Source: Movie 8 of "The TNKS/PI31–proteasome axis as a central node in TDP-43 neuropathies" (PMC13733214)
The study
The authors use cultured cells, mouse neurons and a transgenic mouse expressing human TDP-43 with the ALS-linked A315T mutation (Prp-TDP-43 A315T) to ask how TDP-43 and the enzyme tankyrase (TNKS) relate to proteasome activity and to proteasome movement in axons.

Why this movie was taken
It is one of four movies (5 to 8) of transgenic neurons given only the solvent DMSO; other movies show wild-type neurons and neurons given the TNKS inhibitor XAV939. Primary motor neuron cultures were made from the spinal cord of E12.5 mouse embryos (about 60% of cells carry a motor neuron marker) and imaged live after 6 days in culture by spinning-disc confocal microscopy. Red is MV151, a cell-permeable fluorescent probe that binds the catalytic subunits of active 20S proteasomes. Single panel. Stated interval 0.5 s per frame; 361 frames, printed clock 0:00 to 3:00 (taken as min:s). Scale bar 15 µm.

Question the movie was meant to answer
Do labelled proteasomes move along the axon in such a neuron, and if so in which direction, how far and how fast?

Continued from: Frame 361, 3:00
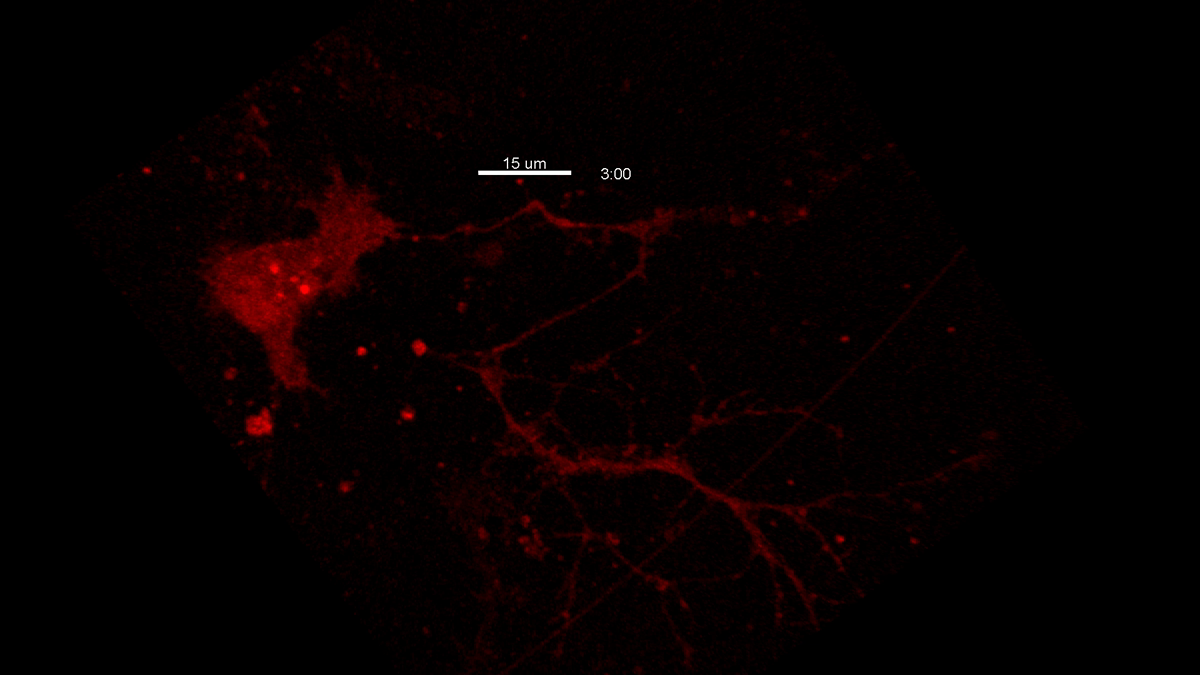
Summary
Proteasomes marked by MV151, which binds their active sites covalently and so reports those active when labelled (PMC6438883), fill the cell body and continue into a thin process and a branched arbor, mostly as a diffuse pool. Most resolvable spots stay fixed from 0:00 to 3:00, including those in the soma and the brightest beads beyond the branch point, suggesting anchored clusters or probe-filled compartments.

The thin process is the exception: three small points move along it toward the cell body. The brightest leaves a swelling at 0:00, pauses from 0:20, steps back about 1 µm by 0:51, returns, stalls at a small nub from about 1:20 to 2:05, then moves on. A second leaves the nub at about 1:34. The two come together at about 2:45 and stop close to the soma. A third, fainter point starts at the bend farther out, idles for much of the movie, then runs into the swelling by about 2:55. The swelling and nub stay still as points pass, so the neurite is not sliding. Dynein-driven cargo with long pauses fits best, but no motor is seen. Overall signal falls by a quarter to a third across soma, arbor and twigs, mostly from bleaching.

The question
Yes, a few labelled points move, with net travel toward the presumed soma. The brightest covers about 8 µm in three minutes (0.05 µm/s on average, up to 0.2 µm/s), the second about 3 µm after leaving the nub, and the third about 10 µm (0.06 µm/s on average, up to about 0.3 µm/s). The only clear movement away from the soma is the 1 µm back-step. Compare 0:00, 0:20, 0:51, 1:37, 2:35 and 3:00. The third is faint and lies beside a fixed spot in mid-movie, so its identity is less certain, and the first two overlap at the nub from about 1:20 to 1:34, so they could have exchanged identities. Following every frame along the thin process, the beaded process and several arbor branches showed no sustained run near 1 µm/s; much dimmer particles would be missed. A wild-type neuron of the same study (Movie 4) does show fast runs in both directions, but one cell of each kind cannot show an effect of TDP-43 A315T, and the axon here is not identified.

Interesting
First, all three points travel the same way. Axonal microtubules are uniformly plus-end-out whereas dendritic ones are mixed (PMC9033047), so dynein cargo in an axon should head for the soma, as here. Three points are few, however, and the process is thinner than the arbor it appears to join; the broad, spiky-edged cell might even be glial, contacted by another neuron's neurite. Staining afterwards for βIII-tubulin, GFAP, MAP2 and ankyrin G, with EB3 comets for polarity, would test this. A dynein inhibitor should stop the points if dynein moves them.

Second, two cargoes meet and end as one point about twice as bright as either was just before. They could be autophagosomes, late endosomes or lysosomes carrying proteasomes or trapped probe, which would make this organelle rather than free proteasome transport. That they coincide is fairly certain; fusion is not. LC3, Rab7 or LAMP1 markers, a tagged 20S subunit, and epoxomicin competition before MV151 would help.

Third, the swelling and the nub both delay cargo, and beads beyond the branch point stay put, perhaps holding proteasomes at varicosities for local protein turnover. I am unsure, because some beads may be debris outside the neurite. Synaptophysin and membrane markers, with photobleaching recovery, would show where they lie and whether they exchange proteasomes.

